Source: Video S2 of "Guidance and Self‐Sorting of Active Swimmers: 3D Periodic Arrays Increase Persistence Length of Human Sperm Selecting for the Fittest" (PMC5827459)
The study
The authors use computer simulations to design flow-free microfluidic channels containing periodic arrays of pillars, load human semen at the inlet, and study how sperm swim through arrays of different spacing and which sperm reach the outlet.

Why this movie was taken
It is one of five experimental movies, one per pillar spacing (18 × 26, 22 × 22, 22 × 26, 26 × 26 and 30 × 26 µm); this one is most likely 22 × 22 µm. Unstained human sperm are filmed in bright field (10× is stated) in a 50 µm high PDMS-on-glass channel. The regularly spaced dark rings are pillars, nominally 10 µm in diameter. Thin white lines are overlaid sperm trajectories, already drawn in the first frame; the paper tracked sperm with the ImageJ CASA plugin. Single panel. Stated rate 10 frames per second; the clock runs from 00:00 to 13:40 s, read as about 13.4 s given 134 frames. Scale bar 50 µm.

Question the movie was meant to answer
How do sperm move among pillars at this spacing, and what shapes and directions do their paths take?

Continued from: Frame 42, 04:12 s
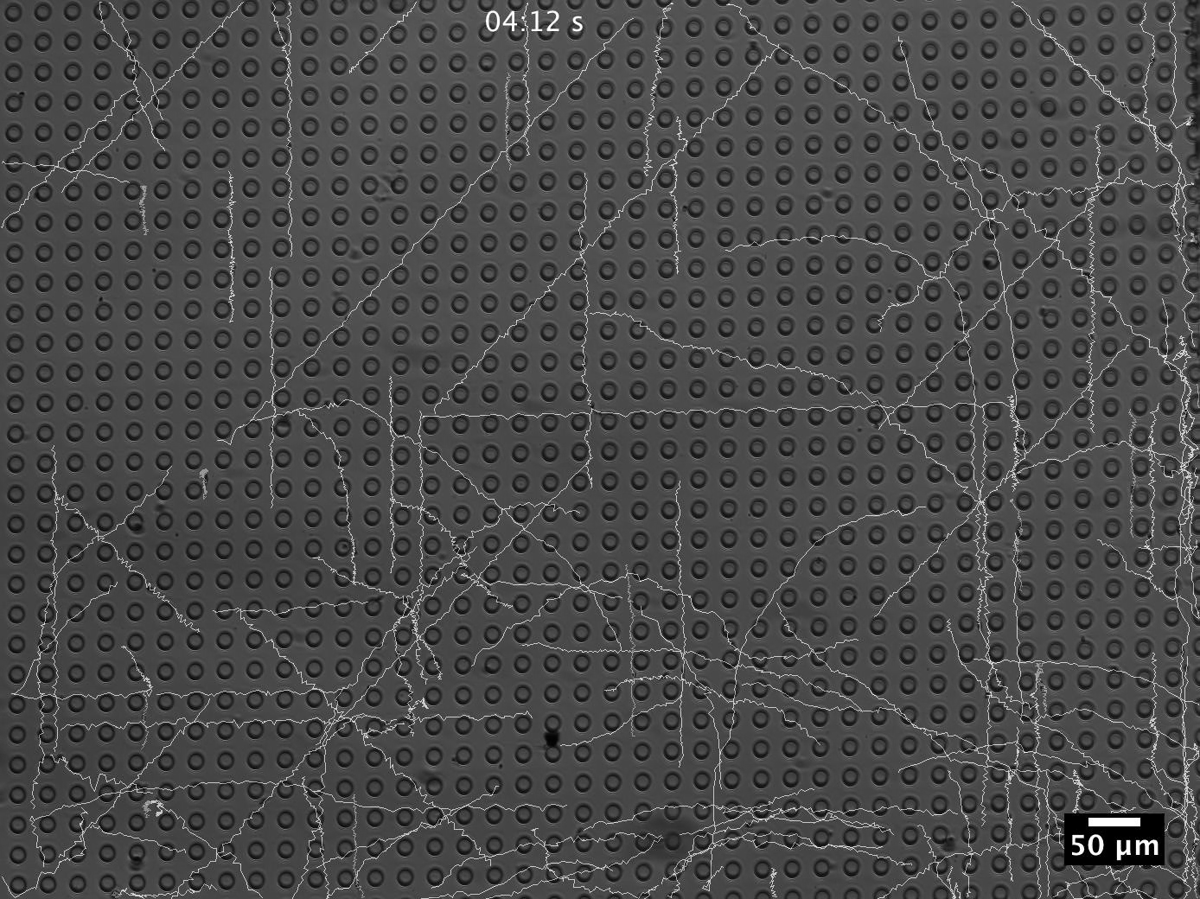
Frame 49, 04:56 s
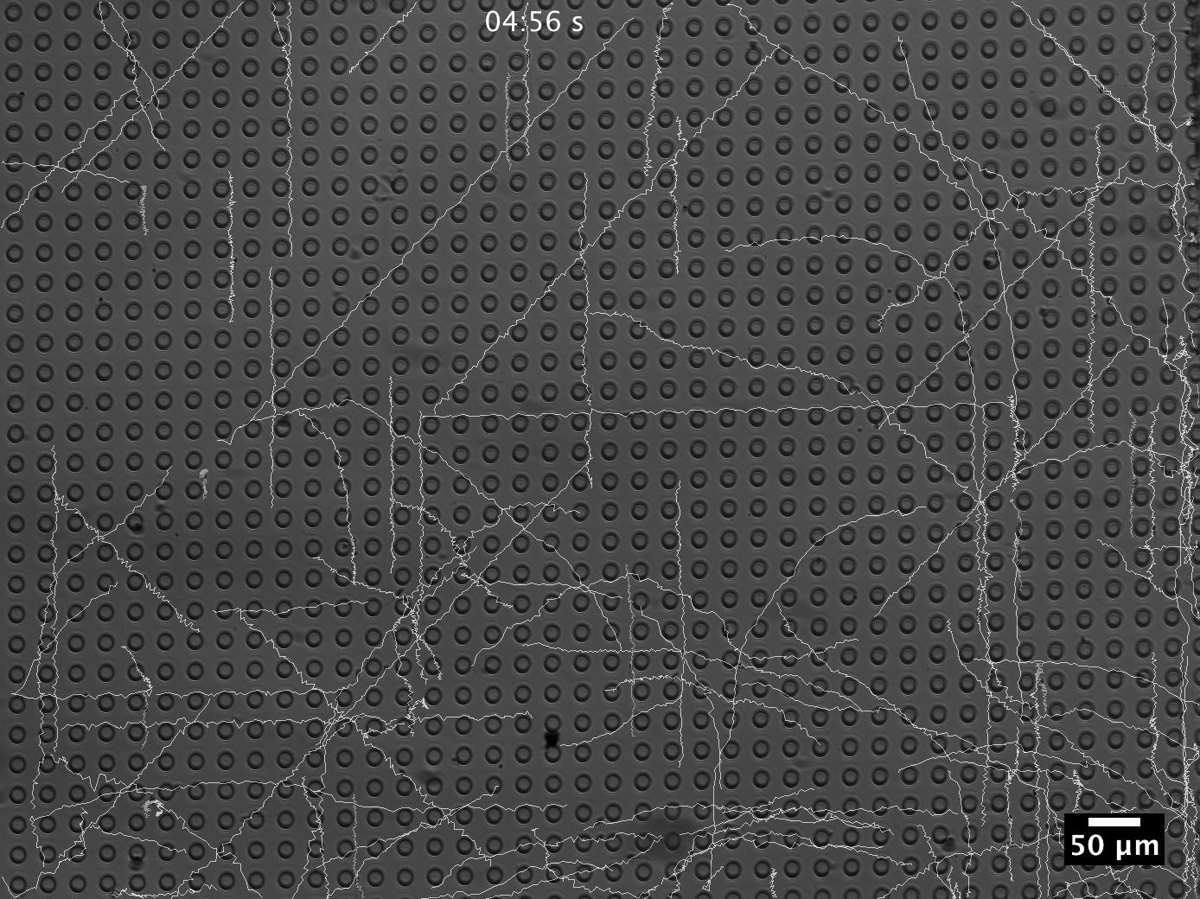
The arc-swimming sperm keeps turning steadily as it crosses the lattice. In these 0.7 s it moves about 27 µm, and its heading rotates by about 7° in the same sense as before. The arc has a radius of roughly 145 µm, about three sperm lengths and six to seven pillar periods. The gentle, sustained turn fits a small, persistent asymmetry in the flagellar beat better than a single deflecting collision.

This cell had just crossed a pillar's outline without deflecting, so it probably swims near the floor or roof, clear of the pillar ends. If so, the arc does not show intrinsic turning overcoming pillar guidance; this cell may simply meet little guidance. Other sperm meanwhile continue along columns, nearly all toward the same end of the channel. Whether a cell turns freely or follows a lane may therefore depend partly on its height, which cannot be read directly here.

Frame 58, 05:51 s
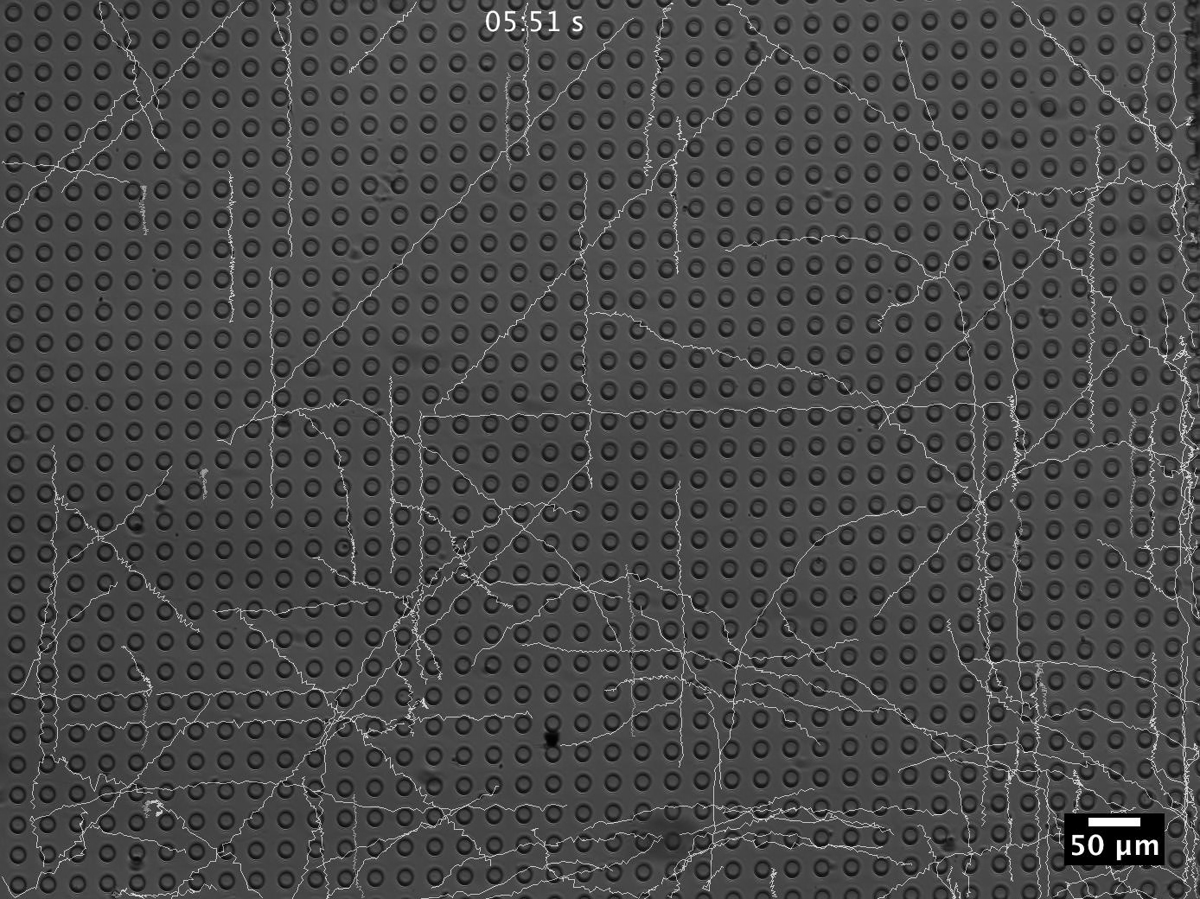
A sperm on a diagonal approaches the busy gap near the crowded side and holds its course. Over these 0.9 s it advances about 19 µm, roughly 21 µm/s, with its heading staying within a few degrees of 45°, and its head slips between the pillars on either side. A slower cell in the column lane moves toward the same gap from further back.

Two other cells had been near this gap at the start, one leaving on an arc and one along the column. The convergence of tracks here therefore comes from several sperm using the gap at different times, and no cell has stalled in it. Elsewhere in the open lattice another swimmer turns from nearly along a row toward a diagonal, so lane changes do occur, but this diagonal cell shows that a gap with many crossing tracks need not be a turning point.

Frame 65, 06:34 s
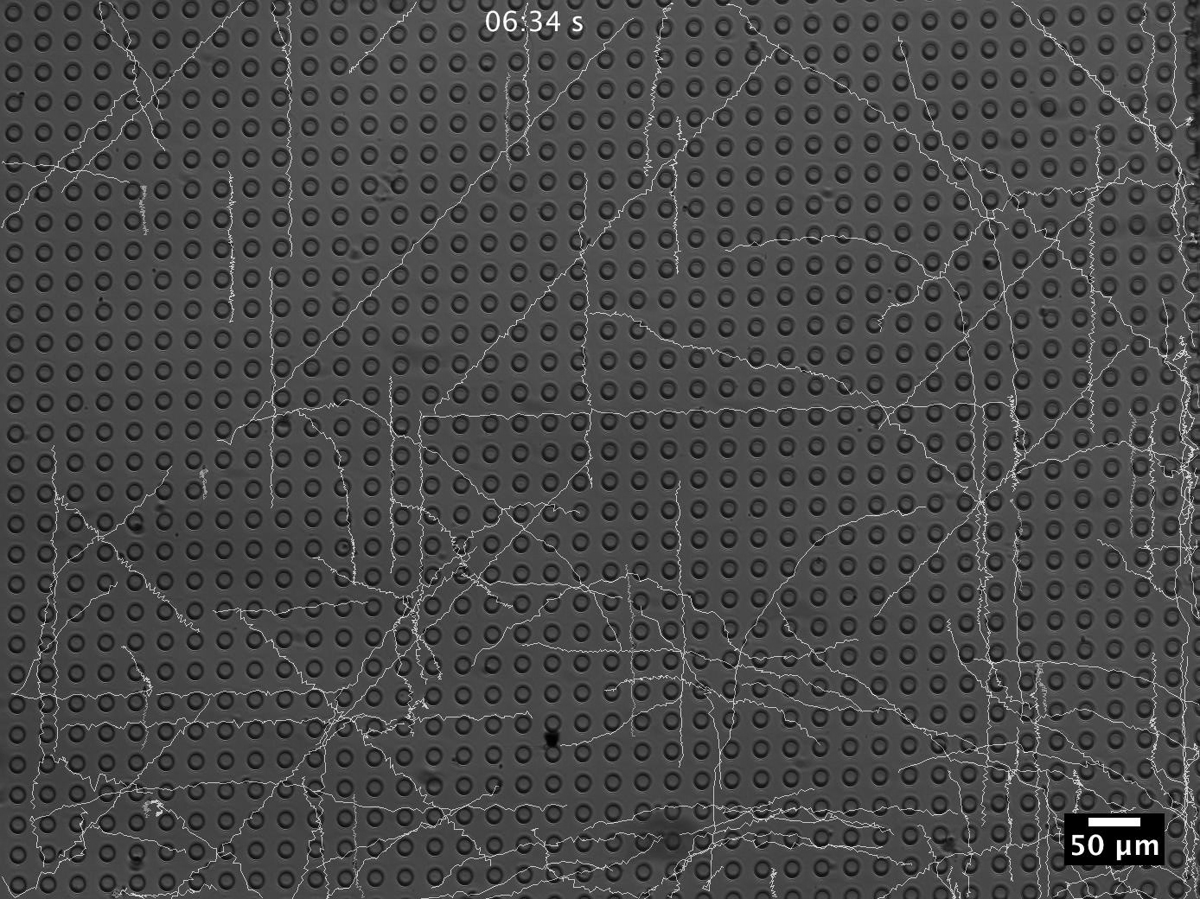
The diagonal sperm crosses the busy gap without changing course. It advances about 13 µm in these 0.7 s, and its heading stays within about 2° of the diagonal as it leaves the gap, while the slower column cell is still some 60 µm behind. With no other head in the gap, this is a crossing of routes and not an encounter.

The dark rings measure about 11 µm across against the 22 µm period, close to the nominal pillar diameter. The diagonal passage is therefore only about 5 µm wide, against about 11 to 12 µm for rows and columns. A head about 3 µm wide fits, but its sideways swing and the tail wave have very little clearance. Close contact or fluid drag on both sides would resist turning, which fits the straight diagonal course seen here. It applies only to cells swimming between the pillars, since others cross the lattice on curves.

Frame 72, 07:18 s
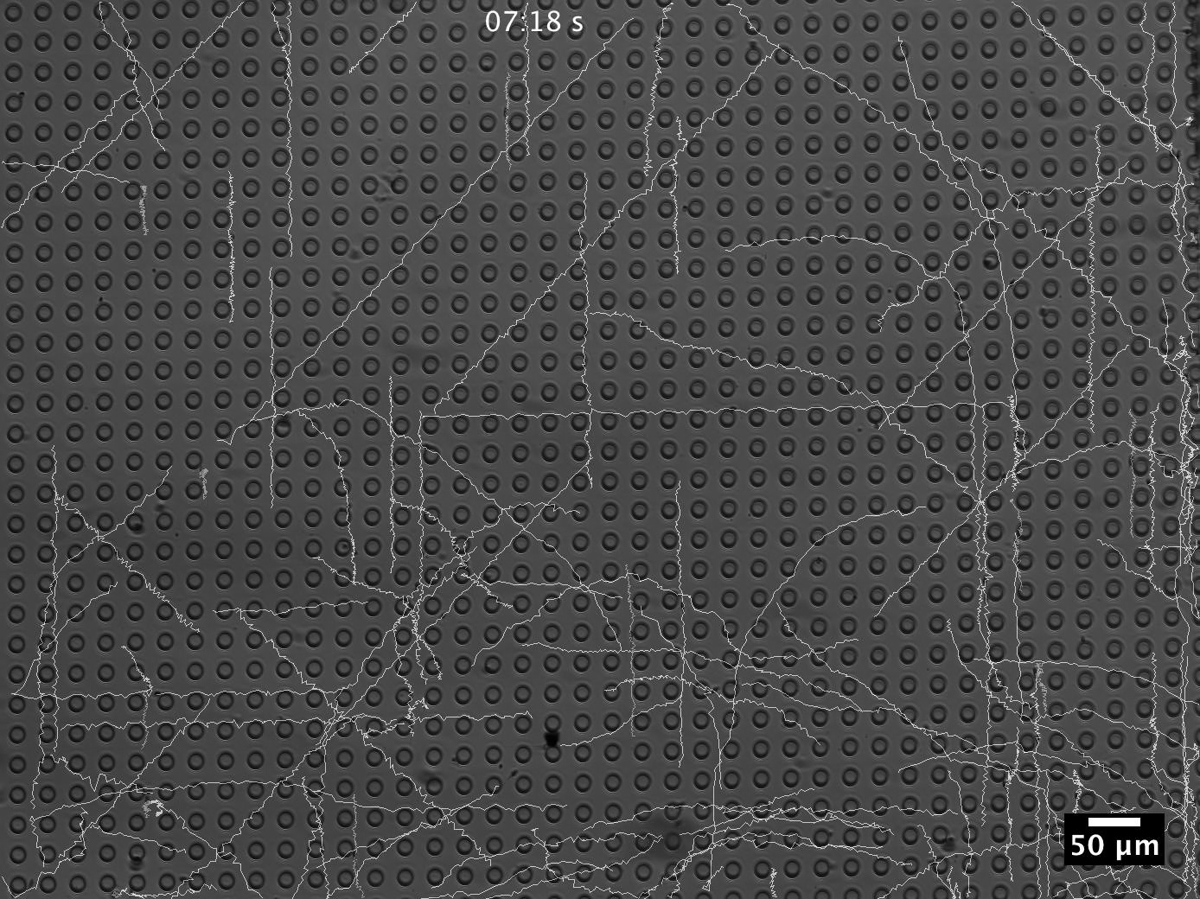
Two sperm meet head to head in the lane beside the side wall and pass each other. One comes off a diagonal toward the wall while the other swims along it; their heads draw within about 4 µm, lie side by side for a few tenths of a second, and then separate with neither reversing. The narrow lane at the wall brings cells together, yet the encounter only briefly holds them up.

Part of each tail is visible as a faint line behind the head. Head and tail together, about 55 µm by other measurements, would span about two and a half pillar periods, so while the head enters one gap the tail should still beat between pillars already passed. Turning sharply would swing that tail into them, which could help keep a cell in its lane. A gentle curve is less restricted: on the 145 µm arc the path bows by only some 3 µm over one cell length.

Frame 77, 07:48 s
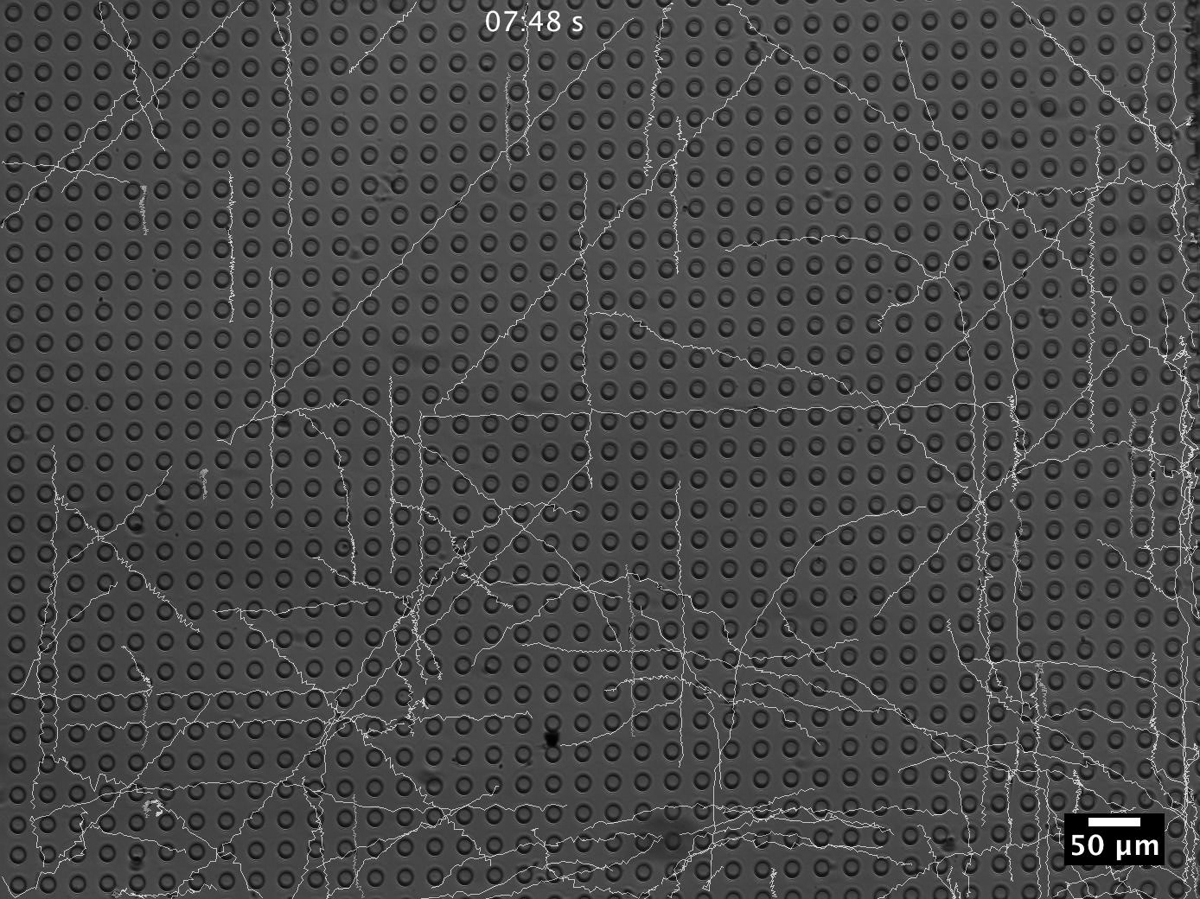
Sperm speeds remain widely spread, with no sign that the lattice slows all cells alike. In this half second the followed cells range from about 5 to 34 µm/s, with a median near 18 µm/s. About a quarter exceed 25 µm/s, the usual threshold for rapid progressive swimming. A long-diagonal swimmer is among the fastest at about 35 µm/s, while many column swimmers move much more slowly. Sustained fast progress is therefore possible even in the narrowest open direction.

These speeds take the lattice's nominal 22 µm as the centre-to-centre period. That ruler also gives pillars about 11 µm wide and heads about 5 to 6 µm long, close to their expected sizes, whereas the printed bar makes all of them about a third larger. By the bar the same cells would be about a third faster. The order of fast and slow cells does not depend on this choice.

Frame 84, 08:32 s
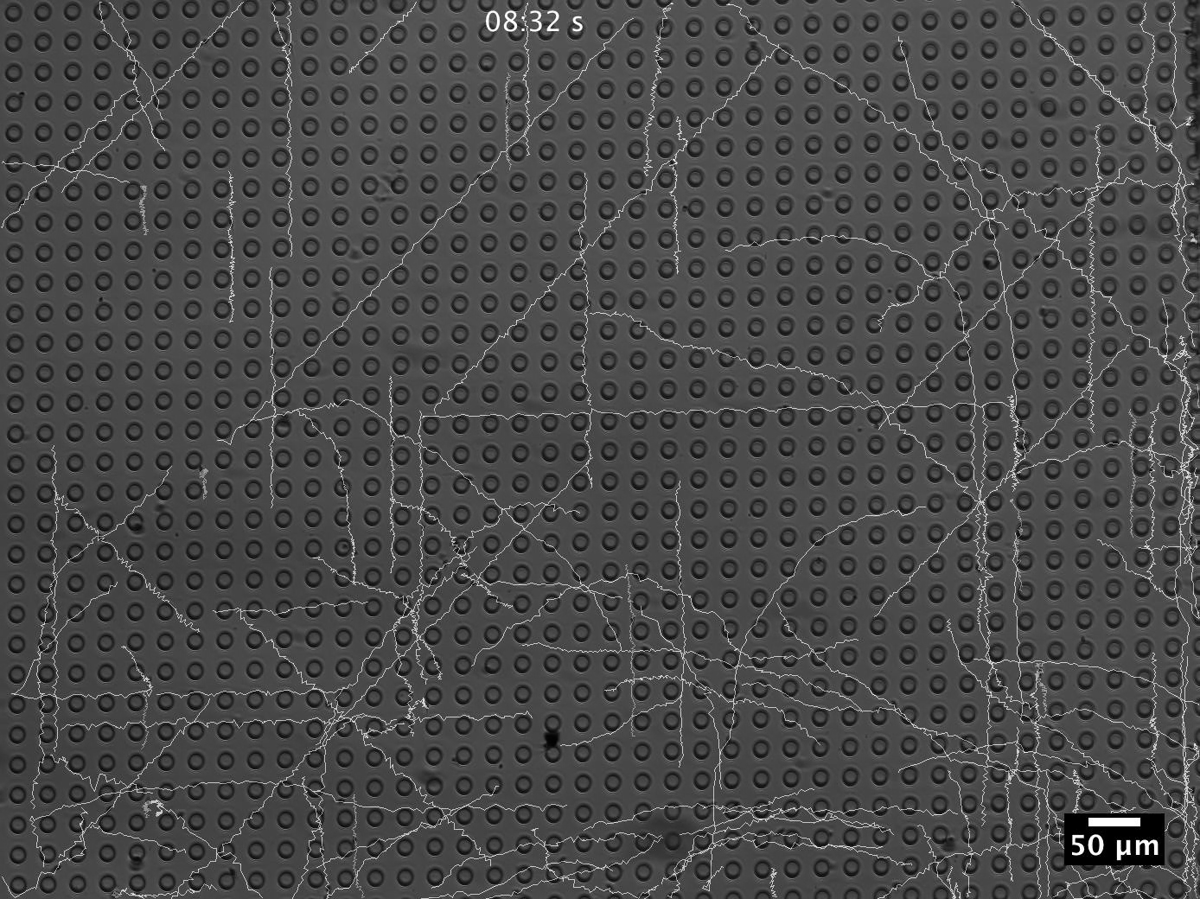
A faster sperm overtakes a slower one in a column lane. Their heads come within about 4 µm late in these 0.7 s, both moving toward the same end of the channel, and the faster cell moves ahead. A lane about 12 µm wide leaves room for two heads about 3 µm wide, and the cells may also differ in height in the 50 µm deep channel. A shared lane therefore does not form a strict queue.

Height probably matters in a second way. About one in six of the followed cells in the open lattice carries its head across a pillar's outline during this interval. If the pillars blocked the whole depth this would be impossible, so these cells probably pass above or below the pillar ends. In other work, sperm accumulate at surfaces (PMC4667638), and swimming near them can curve. Some broad arcs could therefore come from cells skimming the floor or roof, while cells deeper among the pillars are held to lanes.

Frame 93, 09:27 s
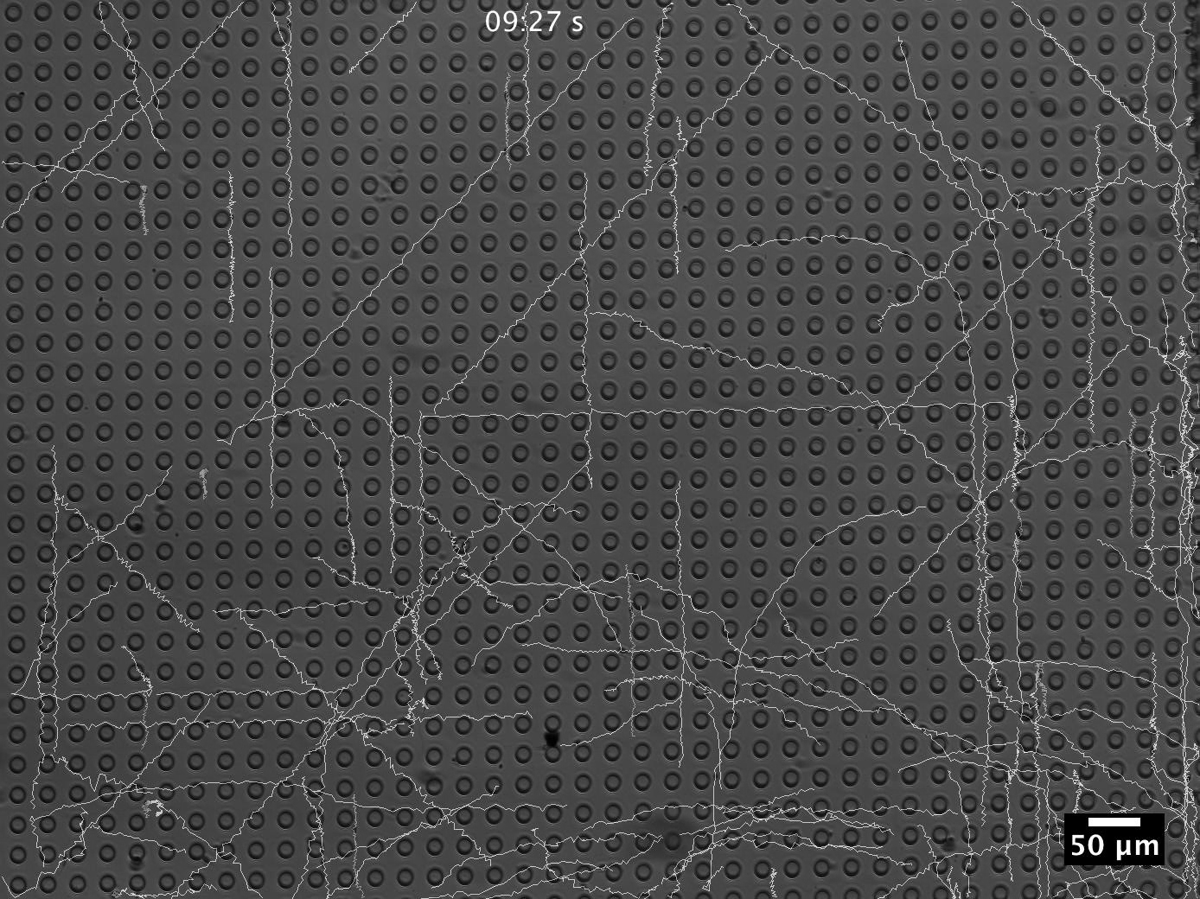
A sperm crosses the middle of the lattice on a heading that has no open lane. In these 0.9 s it swims about 21 µm, roughly 23 µm/s, at about 10 to 20° to the rows, turning only slightly. The drawn path it follows spans roughly 230 µm. Near this heading, rows of pillars along a one-in-three direction lie only about 7 µm apart, less than the pillar diameter, so a cell between full-height pillars would have to dodge them repeatedly.

Here the head passes across the edge of a pillar's outline and does not swing around it. Probably the cell swims where pillar ends leave some clearance, near the floor or roof, so its course is mostly its own. Its small sidesteps could still be light contacts with pillars, or head yaw and locating error. Oblique routes like this therefore say little about how strongly pillars deflect the cells that swim among them.

